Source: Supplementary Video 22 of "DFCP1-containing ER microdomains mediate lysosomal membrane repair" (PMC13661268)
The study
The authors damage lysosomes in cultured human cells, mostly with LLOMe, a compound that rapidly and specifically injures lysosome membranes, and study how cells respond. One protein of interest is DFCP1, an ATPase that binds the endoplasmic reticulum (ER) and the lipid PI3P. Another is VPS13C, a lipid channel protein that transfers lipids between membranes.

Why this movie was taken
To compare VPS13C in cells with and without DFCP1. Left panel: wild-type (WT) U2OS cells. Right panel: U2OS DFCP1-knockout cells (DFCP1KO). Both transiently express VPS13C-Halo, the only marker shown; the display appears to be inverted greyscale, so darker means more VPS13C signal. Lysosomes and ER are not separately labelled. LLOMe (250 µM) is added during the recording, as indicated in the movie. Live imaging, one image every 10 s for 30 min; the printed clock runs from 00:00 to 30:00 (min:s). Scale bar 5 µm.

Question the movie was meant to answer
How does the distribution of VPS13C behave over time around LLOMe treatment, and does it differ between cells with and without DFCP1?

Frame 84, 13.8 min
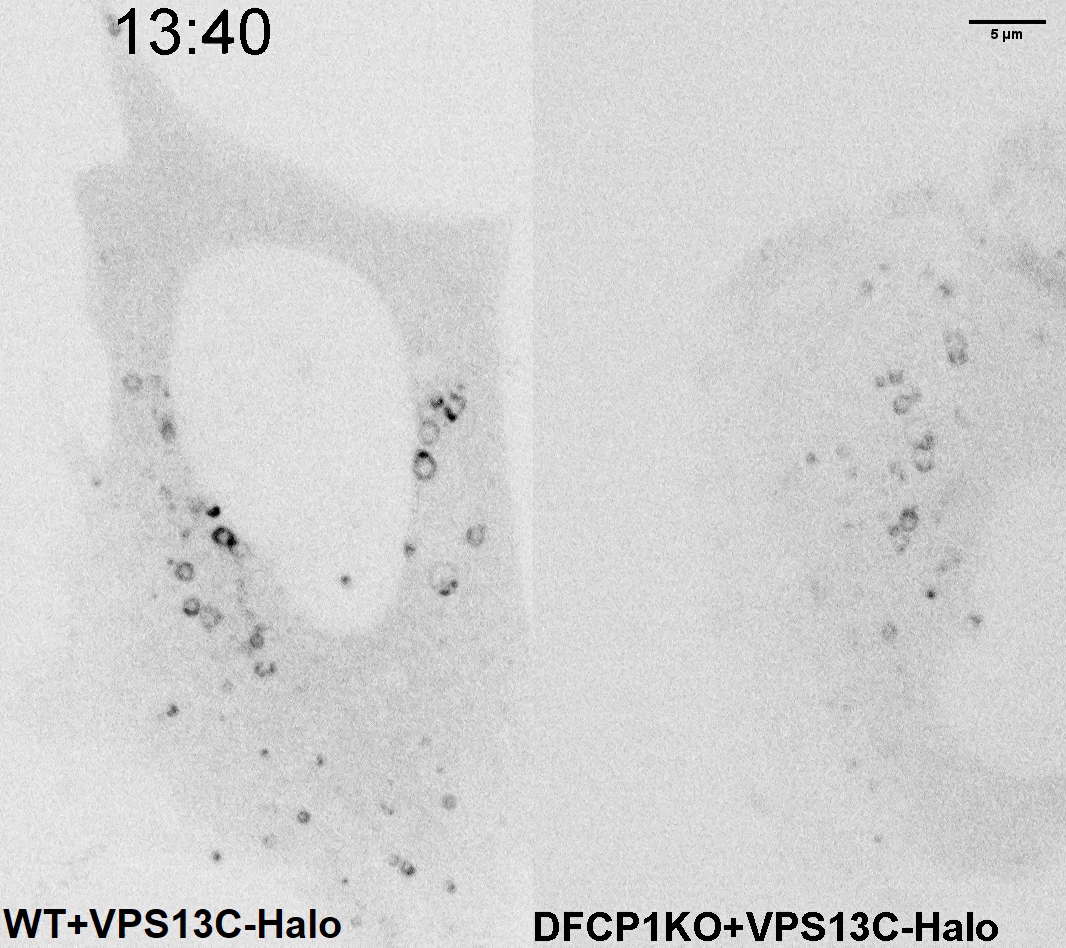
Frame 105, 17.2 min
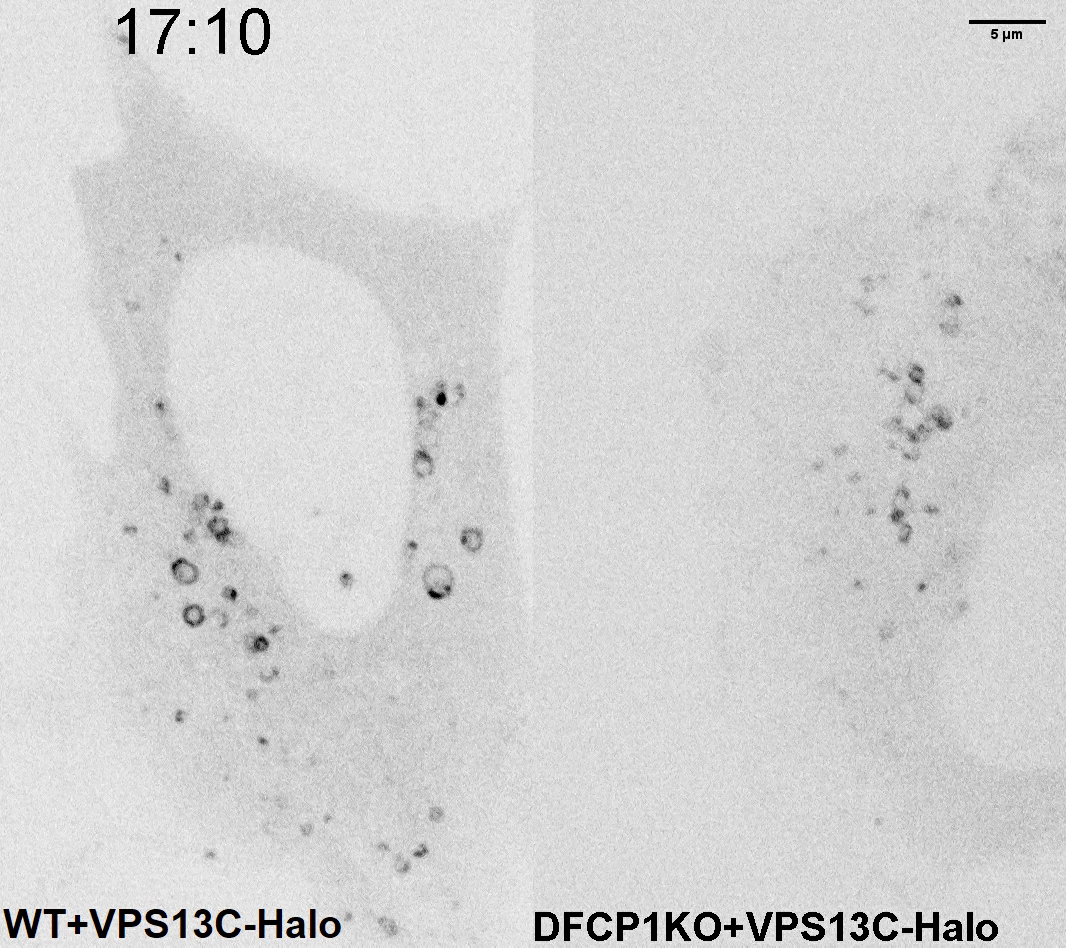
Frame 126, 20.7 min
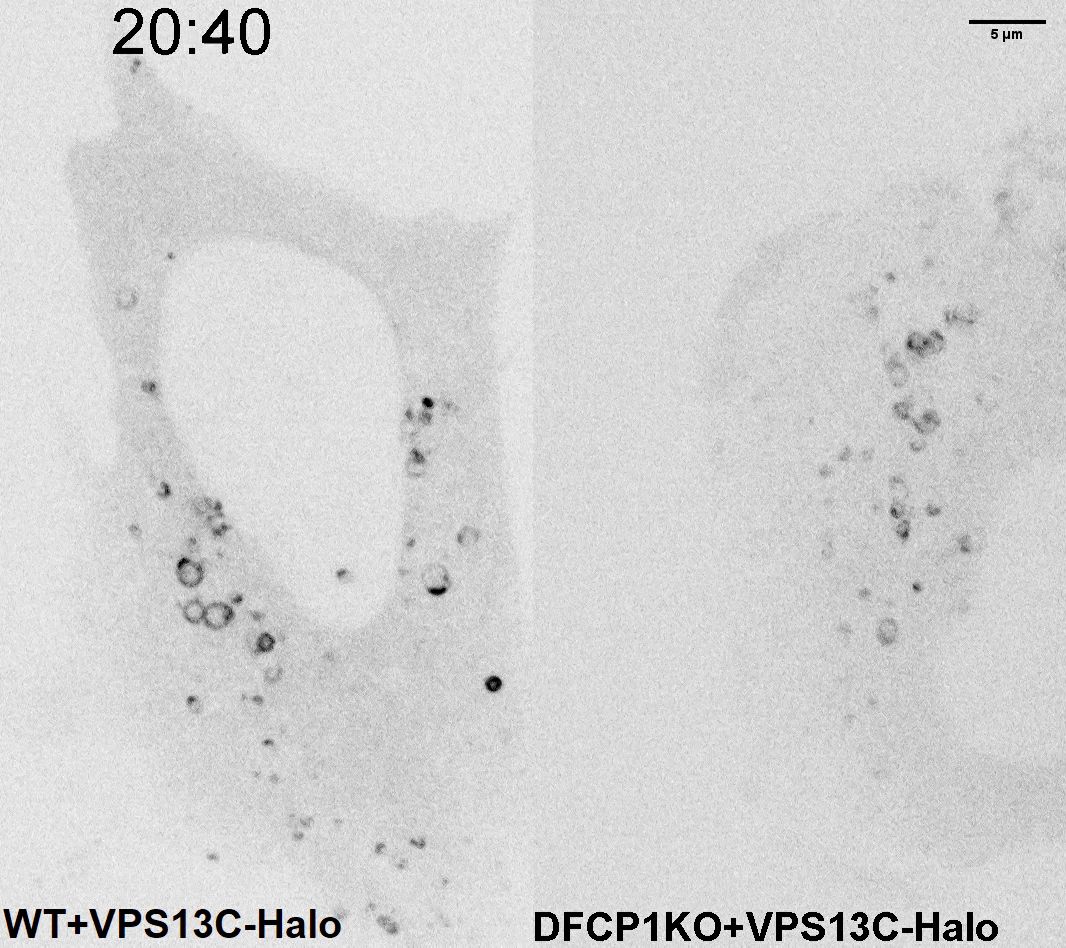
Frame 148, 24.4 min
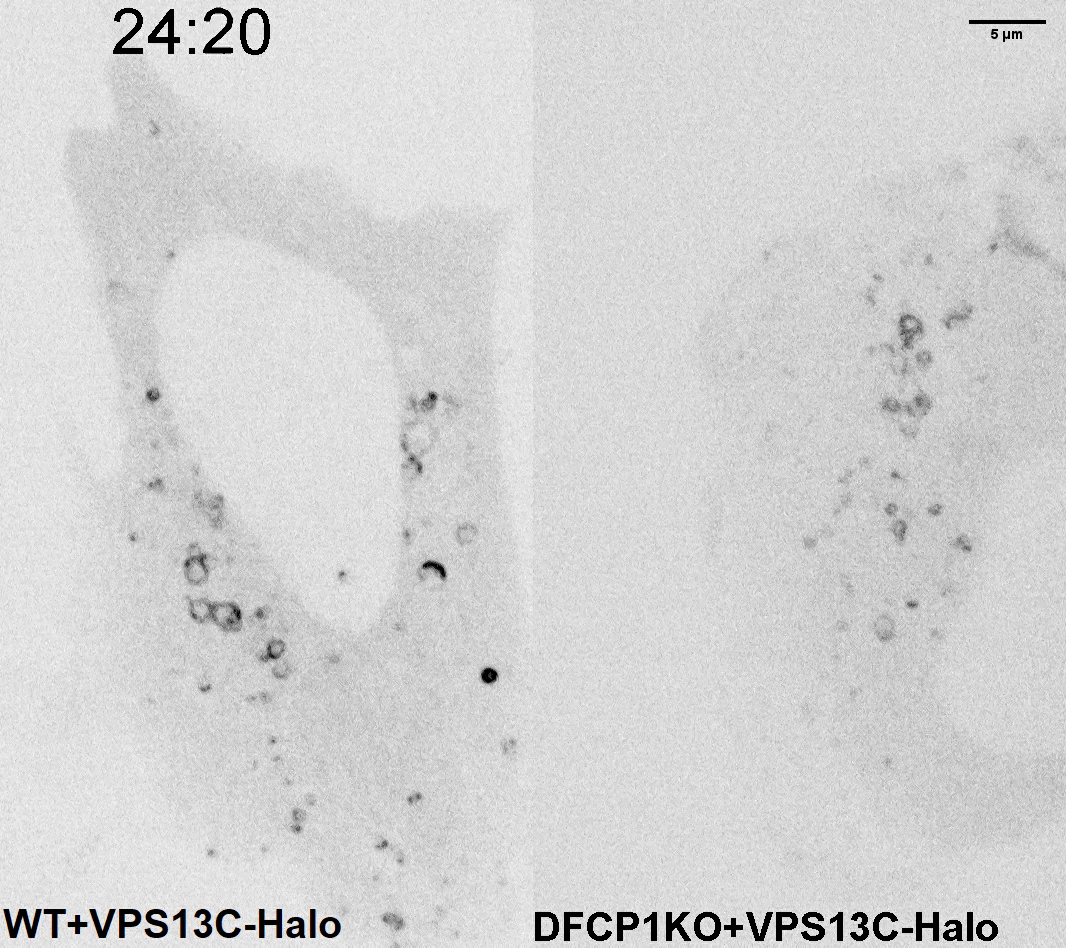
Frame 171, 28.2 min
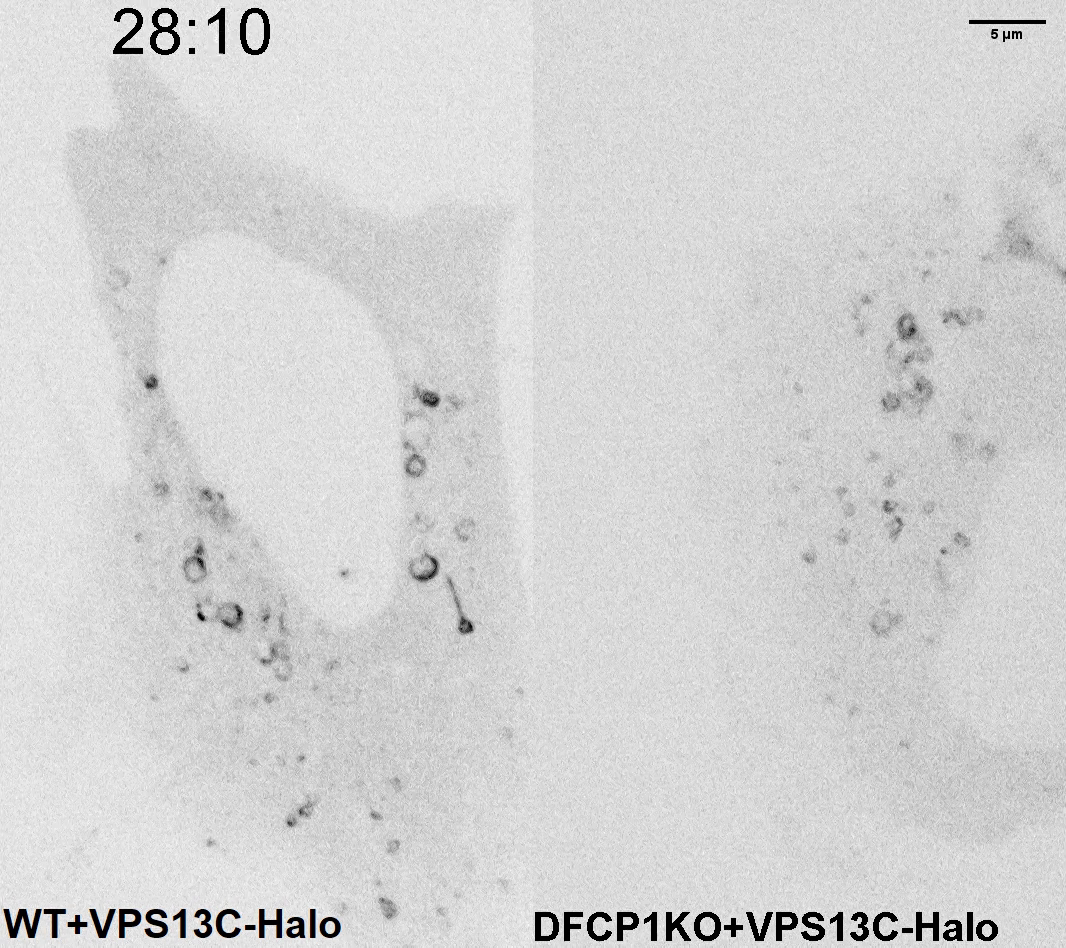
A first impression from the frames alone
Cap held in one orientation for minutes, then a full turn and a full turn back. Seen: the crescent stays on one side of the ring from about 14:20 to 23:10. It then passes round the rim to the opposite pole by 24:20, completes a turn by about 25:20, and returns through the opposite pole (26:30) to finish by about 27:10. A fainter second patch moves with it in the first turn, which favours rotation of the whole organelle. Inference: the switch from locked to turning suggests a tether, perhaps ER, was released or remodelled. A turn out and a similar turn back could be torsional recoil of a twisted attachment or alternating motor pulls. Organelle rotation is normally invisible with an even coat; the cap acts as a pointer.

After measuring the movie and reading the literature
A damaged lysosome's cap circles, then circles back
In one wild-type cell, one swollen ring (presumably a damaged lysosome) kept its bright VPS13C cap on one side for about nine minutes, after which the cap went once clockwise in two minutes and about once back in the next two; in the way out the rest of the ring's pattern moved with it, in the way back it did so only in part.

First, what could not be tested: the movie has no lysosome, ER or microtubule marker, so neither the organelle's own motion nor its cause is directly shown, and the evidence is one ring in one cell.

After LLOMe, VPS13C gathers on damaged lysosomes in wild-type cells as bright caps, which the source paper describes as DFCP1-dependent microdomains. A cap also shows which way a round organelle faces.

One large ring beside the nucleus held its cap in nearly the same direction from 14:20 to 23:10 (mean 78 deg, SD 17). From 23:20 to 25:20 the cap travelled 371 deg clockwise, then from 25:30 to 27:20 about 400 deg back. A second method gives the same path, the panel drifted 3 px or less and no frames repeat. The observation is confirmed, in 1 of 3 capped rings measured. One of the other two was measured only before the turn, and its cap visibly changed sides later. The cap also widened before and during the turn.

Did the organelle turn, or did the cap slide round it? With the cap masked, the remaining pattern followed the cap in 11 of 11 outward steps, with correlation 0.92 against at most 0.24 for synthetic sliding caps. Both cap edges went fully round. Turning of the whole pattern is therefore well supported on the way out; that the lysosome turned inside it is inferred. On the way back only 5 of 11 steps agree and 6 prefer the opposite direction. The rim was brightening then, so VPS13C was being redistributed, and a full turn back of the organelle is not established.

None of the four other movies opened shows a clean turn out and back. Video 21 offers a partial likeness: a cap stays put, slips one way, then moves far the other way, but it spreads strongly and a second DFCP1 patch does not follow at first. Sliding and spreading therefore occur in this system. The knockout had no lasting cap to follow in the region viewed.

The cause is open. Steps persist in direction (lag-1 +0.73), yet a simple range test gives only p = 0.046 for an event picked by eye. Motor pulls or flow would suffice. Tether release and recoil remain a guess.

The parts of the paper read and a word search mention no rotation; its figures were not offered. Rotating phagosomes are known from engineered particles. What is left as new is one example made visible by a contact-site protein: a pointer for experiments, not a new mechanism.

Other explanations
1) VPS13C/DFCP1 domain slides, spreads or treadmills round a still membrane, or an ER sheath turns round a still lysosome. For: Video 21's second patch does not follow and its cap spreads; this cap widens from 109 to 166 deg by frame 155; 6 of 11 return steps do not co-rotate. Against: 11 of 11 outward steps co-rotate and both edges go all the way round. About 25% outward, 55% as a major part of the return.
2) Free rotational diffusion. For: a 0.8 µm sphere in a medium 10-100 times as viscous as water gives about 14-45 deg RMS per 10 s (established formula, assumed viscosity), covering the observed 37 deg; range test only p = 0.046. Against: long one-signed runs, lag-1 +0.73. About 20% as the cause.
3) Torsional recoil of a twisted attachment. For: +371 then -400 with quick reversal. Against: n = 1, overshoot of about 30 deg, no obvious slowing, no attachment visible, and the return is only partly body rotation. About 10%.
4) Alternating pulls by opposed motors: fits as well as 3, untested; part of the best explanation.
5) Drift, repeated frames or centre-fit bias as the source of the cap path: excluded by drift and duplicate checks and the second angle method. Under 2%.

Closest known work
Nearest opened: PMC9512794 (passages): particle-loaded phagosomes in macrophages rotate frequently between translations, with slow-to-fast transitions. Same: intermittent rotation of a membrane organelle. Differs: engineered probe, no damage, no contact-site marker. What is left as new: one example seen by a contact-site protein on a damaged lysosome, with a turn out and back.
PMC11304332 (abstract only): endosomes show discontinuous, serially correlated angular displacements. Same: persistent stepwise rotation. Differs: nanoparticle cargo.
PMC5638882 (abstract only): nanorod cargo rotation in live cells.
PMC9767927 (abstract only): kinesin teams rotate nanorods in vitro.
PMC8316374 (abstract only): SNX19 ER tether restricts endolysosome motility; translation only.
PMC12081312 (opened by word search, no match for rotat, crescent, asymmetr, patch, uniform): VPS13C tethers damaged lysosomes to ER.
PMC13328759 (opened by word search): VPS13C on damaged bead-containing lysosomes; no organelle rotation in matched passages.
Seven title/abstract searches are not exhaustive.

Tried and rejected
Two ring trackers drifted toward the bright cap and gave noisy centres; replaced by an arc fit and checked with a fixed-centre angle. A first script failed on an import. The second-patch search loses the patch from frame 155 as the rim brightens. The fitted centre makes a small clockwise loop in the first turn, shifted opposite to the cap as fit bias would be, so rolling is not claimed. Brightness not interpreted (saturation). Ring B was measured only to frame 102 and the smaller capped ring in Video 21 not at all, so a frequency of turning cannot be given.

